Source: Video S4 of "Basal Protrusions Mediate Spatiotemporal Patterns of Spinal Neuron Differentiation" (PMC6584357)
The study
The authors label small numbers of cells in living, anaesthetised zebrafish embryos and follow them by confocal time-lapse as they become neurons, mostly in the spinal cord, to learn how cell shape changes during differentiation and how the pattern of differentiation is controlled.

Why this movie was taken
It looks at another brain region, the dorsal telencephalon, for comparison with the spinal cord. Telencephalic cells were filmed between 20 and 40 h post fertilization. No mutation or treatment is mentioned for this movie. Scattered cells carry a membrane label (green; most likely membrane-GFP from mRNA injected into one cell of the 16-64-cell embryo, though the legend says only 'membrane labelled'). The movie follows a pair of differentiating neurons. Single panel, dorsal view, maximum projection of a confocal stack; basal is to the top, so apical is towards the bottom. The printed clock runs from 0 to 292.5 min, about 7.5 min per frame. Scale bar 10 µm. The paper does not name the other green cells along the bottom edge.

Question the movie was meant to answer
How do the shape and position of these telencephalic cells change over time as they become neurons?

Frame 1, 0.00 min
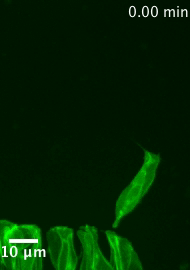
The dorsal telencephalon at this age is a neuroepithelium: progenitors are stretched between an apical surface, where adherens junctions hold them to their neighbours, and a basal surface. A newborn neuron has to leave this epithelium. It shifts its cell body basally, gives up its apical attachment and grows an axon. In the zebrafish spinal cord, differentiating neurons also extend long, transient basal protrusions before the axon forms, and this movie tests whether telencephalic neurons change shape and position in a similar way. The membrane label is scattered, so single outlines can be read against unlabelled tissue that is in fact packed with cells.

The followed pair is still elongated and epithelial-like, about 30 µm from end to end. Membrane lines running inside the shared outline show two cells pressed side by side, possibly sisters. Their bodies taper to a narrow apical foot, which suggests that at least one remains attached at the apical surface, though no junction marker confirms this. The basal end is broad, with two corners and one fine filopodium, so it is already exploring, but no axon is visible. The foot stops level with the blunt ends of the other labelled cells, which are probably progenitors across the midline whose apical ends meet the same surface.

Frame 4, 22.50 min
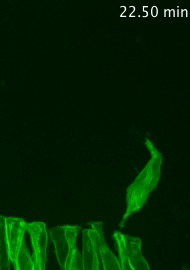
The pair is converting its broad basal end into a single process while its apical end holds on. The filopodium at one basal corner lengthened and branched within the first frames, then thickened into a stout arm about 6 µm long. The arm first bent sideways and then swung to point basally, with fine filopodia at its tip. The other corner spiked briefly and has smoothed away, so one protrusion site now dominates. Growth and reorientation within minutes fit actin-driven exploration, with microtubules perhaps entering as the arm thickens; it is too early to call it an axon. A fine filopodium also projects from the side of the body.

Apically, the shared body has rounded and the stalk below it has become longer and thinner, so cell volume is probably moving basally. The foot stays at the apical surface, shifting along it by about 3 µm together with the facing cells' ends. That common shift is probably tissue movement or drift, and it fits a foot still anchored there.

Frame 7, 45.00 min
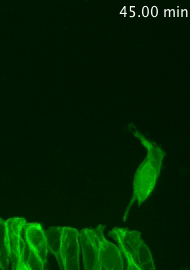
The two cells are now separating apically. One keeps a thin stalk to the apical surface, which lengthens from about 5 to 9 µm as the bodies shift slightly basally. Beside it, the other body ends in a blunt tip by 37.5 min, later with a short spike and no visible foot. It has probably lost or withdrawn its apical attachment, though it may have done so earlier, hidden behind its neighbour.

Basally, the arm swings sideways with long filopodia, thins, then thickens again to about 10 µm with a small forked or looped tip. Such bending and regrowth suggest exploration, possibly an early growth cone, but not yet a committed axon. The opposite basal corner has sharpened again, so my remark that one site dominates was premature; it may belong to the second cell.

Across the midline, a cell rounds up fully at the apical surface by 37.5 min and loses that shape by 45 min. This is apical mitotic rounding, which supports the progenitor identity; division is likely but not resolved.

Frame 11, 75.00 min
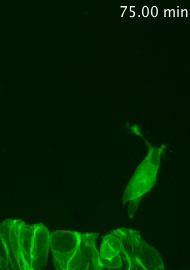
The apical stalk is now retracting, so the second cell of the pair is probably leaving the ventricular surface too. Its stalk stays thin until 60 min, when it bends and ends in a fine trailing filament while the gap to the facing progenitors widens from about 2 to 3.5 µm. It then shortens to about 6 µm and broadens into a blunt process. Loss of adhesion followed by actomyosin contraction would explain this, but without a junction marker abscission cannot be told from withdrawal of the whole foot. The neighbour's apical end forms a new point beside it, and the two bodies seem to slide past each other with little net basal movement.

Basally, the arm stays near 10 µm but becomes a thin shaft with a swollen, filopodial tip, more like a growth cone. The opposite corner grows a short filopodial process, perhaps one per cell.

Across the midline, a progenitor rounds at 52.5 min and two rounded outlines lie there at 60 min, consistent with division.

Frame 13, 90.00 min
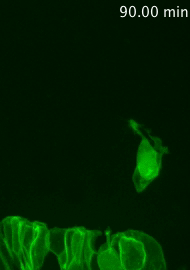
Both neurons have now withdrawn from the ventricular surface, and their bodies are moving basally. The remaining apical process shortens quickly, by about 5 µm up to 82.5 min and 3 µm more by 90 min, which widens the gap to the facing progenitors to roughly 12 µm. The brighter cell's apical point also disappears, leaving a smooth, rounded rear. Because the basal tips barely advance, the pair becomes more compact. This fits actomyosin contraction at the rear of detached cells, although basal pulling could contribute.

The separating outlines support one basal process per cell: the brighter body continues into the long arm, now thicker and somewhat shorter as the body closes on it, while the dimmer cell spreads into a ragged, filopodial end. Neither is clearly a stable axon.

Across the midline, one progenitor rounds fully at 82.5 min and narrower outlines lie there at 90 min, consistent with division. A nearby cell's body lies away from the surface but keeps a thin apical stalk, either a cycling progenitor or another early neuron.

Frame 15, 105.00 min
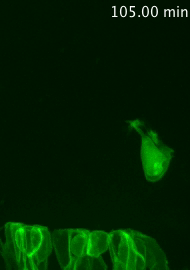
The detached neurons are clearing away their apical ends and drawing their bodies together. The dimmer cell's pointed rear, the last of its apical process, rounds into a smooth cap beneath the brighter body. It withdraws about 2 µm by 97.5 min and 1 µm more by 105 min, slower than before, and the gap to the facing progenitors reaches about 17 µm. The basal tip of the arm hardly advances, so this is still mainly shortening from the rear, probably by cortical contraction. Bright internal spots near the rear could be Golgi or endosomes, possibly including retrieved apical membrane.

The brighter cell's arm splays into a broad filopodial tip, while the dimmer cell's ragged edge gathers into a short basal process that points along the arm, plus a side corner. Both are still exploring.

Across the midline, a progenitor rounds at 97.5 min and narrow outlines replace it by 105 min, again consistent with division. Beside it, two rounded outlines lie side by side at 105 min, probably daughters of another dividing progenitor. They crowd the place where the thin-stalked cell stood, so that cell is probably hidden rather than gone.

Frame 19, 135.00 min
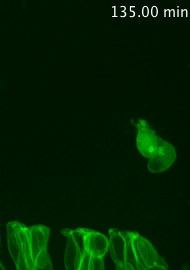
The two neurons are now sliding apart into a staggered pair, because the brighter body moves into its own basal process. Its rear shifts about 6 µm basally while the arm's tip hardly advances, so the thin shaft becomes a short, broad, filopodial stump. This looks like translocation along a leading process, probably with actomyosin pushing from behind; it also argues that the arm is not yet an axon.

The dimmer cell first extends its own basal process. By 112.5-120 min it reaches roughly 12 µm along its neighbour's arm and meets the arm's splayed tip, with a clear slit between the two, so each cell has had one basal process. It shortens by 127.5 min and can no longer be told from the stump at 135 min. The cell itself is left nearer the ventricle; its rear turns angular at 120-127.5 min with little net movement, then rounds and retracts by 135 min. Bright internal spots face each other across the contact, possibly Golgi or endosomes.

Across the midline, progenitors keep rounding apically, with paired round outlines at 120 min consistent with division. From 120 min a small stalked bulb shows again where the thin-stalked cell's foot was, probably that cell's apical endfoot squeezed by rounded neighbours.

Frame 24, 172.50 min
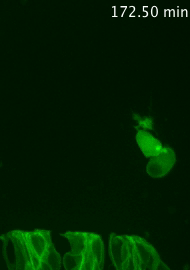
The brighter neuron pauses its translocation and remodels its leading process. Its rear and body hardly move, while the broad basal stump spreads sideways into a ragged fan from about 150 min. By 172.5 min a narrow neck sets this fan off from the rounded body, and a faint, long filopodium reaches basally from it. This looks like a growth cone re-forming, but no axon shaft has extended.

The dimmer neuron does not actively return to the ventricle: its shift of about 1-2 µm roughly matches that of the facing progenitors, so tissue drift probably explains it. It transiently forms corners at its side and rear, then rounds. Its contact with the brighter cell narrows, with bright spots still facing across it. A faint strand beside the brighter body leaves open that part of the fan belongs to the dimmer cell.

Across the midline, the rounded progenitor narrows. Another cell becomes scooped below a retained apical corner, perhaps indented by an unlabelled, rounding neighbour while its apical junctions hold.

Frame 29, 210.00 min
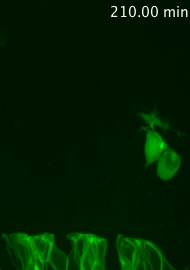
The brighter neuron has stopped translocating and is sending one process sideways from its growth-cone-like fan. A short filopodium on the fan's flank lengthens into a thin arc by 195 min. By 210 min it is a tapering process roughly 10 µm long with small swellings near its tip. Having outlasted the fan's other filopodia, it could be an early axon turning tangentially, but persistence must decide. It joins the fan, which weakens my suggestion that this part belongs to the dimmer cell, although a hidden connection remains possible. The same body also draws out an apical-pointing spike of about 2-3 µm from 195 min, so detached neurons can still protrude toward the ventricle.

The dimmer neuron makes a larger apical point at 187.5 min but loses it by 195 min. Its round, unlabelled region, probably the nucleus, then appears at the basal side beside the bright internal spot. That suggests rapid nuclear repositioning, though cell rotation would look similar. Both bodies otherwise drift with the facing progenitors.

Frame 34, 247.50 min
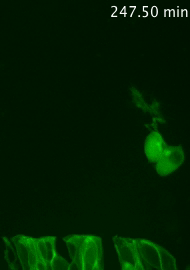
The brighter neuron is now extending its growth cone basally rather than along the sideways process. The fan stays compact until 225 min, sends a faint filopodium basally at 232.5 min, then spreads forward and narrows by 247.5 min into a long, oblique blade with a side branch. Its reach from the cell body roughly doubles, to about 17 µm, while the body stays in place, unlike the earlier translocation. This resembles early axon outgrowth, with filopodia leading and membrane consolidating behind, but the neck remains thin and irregular. The tangential process I suggested as an early axon shrinks to a short stub, so it was exploratory. The apical spike also retracts.

The dimmer neuron elongates, then pulls its rear in by about 1-2 µm and keeps a sharp basal corner. Its bright internal spot moves across to the contact by 247.5 min, leaving the probable nucleus on the far side, through organelle repositioning or cell rotation. A fine strand along the neighbour's flank toward the neck reopens the possibility that this cell contributes to the shared-looking process.

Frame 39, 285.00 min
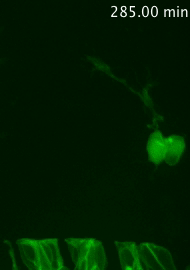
The brighter neuron has now probably begun true axon outgrowth. At 255 min its blade spreads into a filopodial fan and pauses. By 262.5 min the leading edge has jumped about 6 µm, and it then advances at roughly 0.5 µm/min, doubling its reach to about 35 µm while the cell body stays put. A thin shaft consolidates behind an elongated growth cone, probably as microtubules fill the process. The old fan narrows into a branch point, keeping a basal side branch with filopodia, and a short apical spike re-forms from 270 min.

The dimmer neuron moves about 3 µm basally to lie beside its partner, against the slight apical drift of the facing progenitors, so this looks active. Its bright spot ends up basal and its probable nucleus apical, suggesting Golgi or endosomes repolarizing basally, though rotation remains possible. At 255 min a small membrane loop sits at the contact between the cells, but the neck's two strands both root on the brighter body. This favours the brighter cell as the source of the axon-like process, although overlap in the projection could still hide a contribution from its partner.

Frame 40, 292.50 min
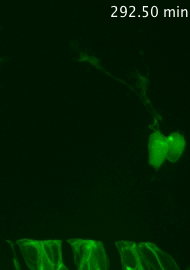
The brighter neuron is still building its axon-like process, and the side branch has become a second growth cone. The leading tip gains about 2-3 µm, somewhat slower than before, to about 37 µm from the cell body. Its growth cone becomes blunter, with a very faint spot ahead that could be a fine filopodial tip or debris, and the shaft behind it straightens and thins, as expected if membrane and cytoskeleton consolidate under tension. The side branch extends basally by about 3-4 µm, moving its swelling to a tip with filopodia, one of them long and curved. Its base now runs beside the shaft as a nearly separate strand, perhaps because the fork has unzipped toward the cell body. Two adjacent processes, one per cell, remain possible, although both appear to lead to the brighter body.

That body lengthens apically by about 1 µm and keeps a faint apical filament, so it is not following the tip. The dimmer neuron shifts about 1 µm basally, with its bright spot still basal, so its polarity has held, but it shows no clear axon of its own. The movie ends with both neurons detached and one probable axon, still branched.

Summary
Telencephalic progenitors stay anchored at the ventricular surface, where labelled cells across the midline keep rounding up apically to divide (for example at 75 and 135 min). The followed pair leaves that epithelium. At 0 min both cells are elongated and at least one probably holds an apical foot. Between about 22 and 75 min the pair builds a thin basal arm with a swollen, filopodial tip while its apical process thins and begins to retract.

Both cells are detached by 90 min and become compact. The dimmer cell briefly extends its own basal process along the arm (112.5-120 min), and by 135 min the brighter neuron has translocated into its arm, leaving a short stump. From about 150 to 210 min it spreads a fan with sideways processes, which mostly retract. From about 240 min a basal, oblique process extends while the body stays put, reaching about 37 µm by 292.5 min. This is probably an axon, though it is still branched. The dimmer neuron shows no clear axon.

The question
The neurons change from elongated, probably attached cells (0 min) to rounded, detached bodies (135 min), and at least one then grows an axon-like process (292.5 min). Their bodies move roughly 15-20 µm basally relative to the facing progenitors, part of which is tissue drift. Most of this movement precedes the lasting process. Before it, basal protrusions are short, about 10-12 µm, and change direction or are absorbed (75, 135 and 210 min).

The order resembles the spinal cord, where neurons retract their basal protrusions and their apical attachment before the axon grows (PMC7550624). The protrusions differ: spinal neurons extend two opposite arms each, averaging 42.6 µm and lasting hours, whereas here I saw about one short arm per cell and no long pair before detachment. The movie answers the question clearly for shape and position, but only partly for this comparison: it shows one pair, has no axon or junction marker, and the pair may have extended protrusions before filming.

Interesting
1. The pair's bright internal spots face each other across the contact at 135 min, and the dimmer cell's spot lies basally by 292.5 min. They could be Golgi or centrosome-associated endosomes repolarizing, perhaps with contact as a cue. In zebrafish retinal ganglion cells the centrosome instead stays with the apical process while the axon grows basally (PMC1636330). Confidence is low to moderate, because rotation could look similar. Label Golgi, centrosomes and nuclei, then ablate one partner.

2. The first basal arm is absorbed as the body moves into it, and the axon-like process emerges later, from a fan that extends and retracts several processes. Retinal ganglion cells in vivo normally skip such a multipolar phase and show it when Laminin α1 is missing (PMC3087191). These telencephalic neurons may therefore choose an axon without an instructive basal contact, or may wait to meet one. I am fairly sure of the sequence in the brighter cell, less sure of the mechanism. Image an early axon reporter such as Kif5c560-YFP together with labelled laminin.

3. The brighter neuron makes an apical-pointing spike after detaching (210 min), with a faint apical filament at the end. It may retain some apical polarity or sense ventricular cues. I am confident of the spike but not its function. Label Par3 and N-cadherin, and perturb them in single cells.

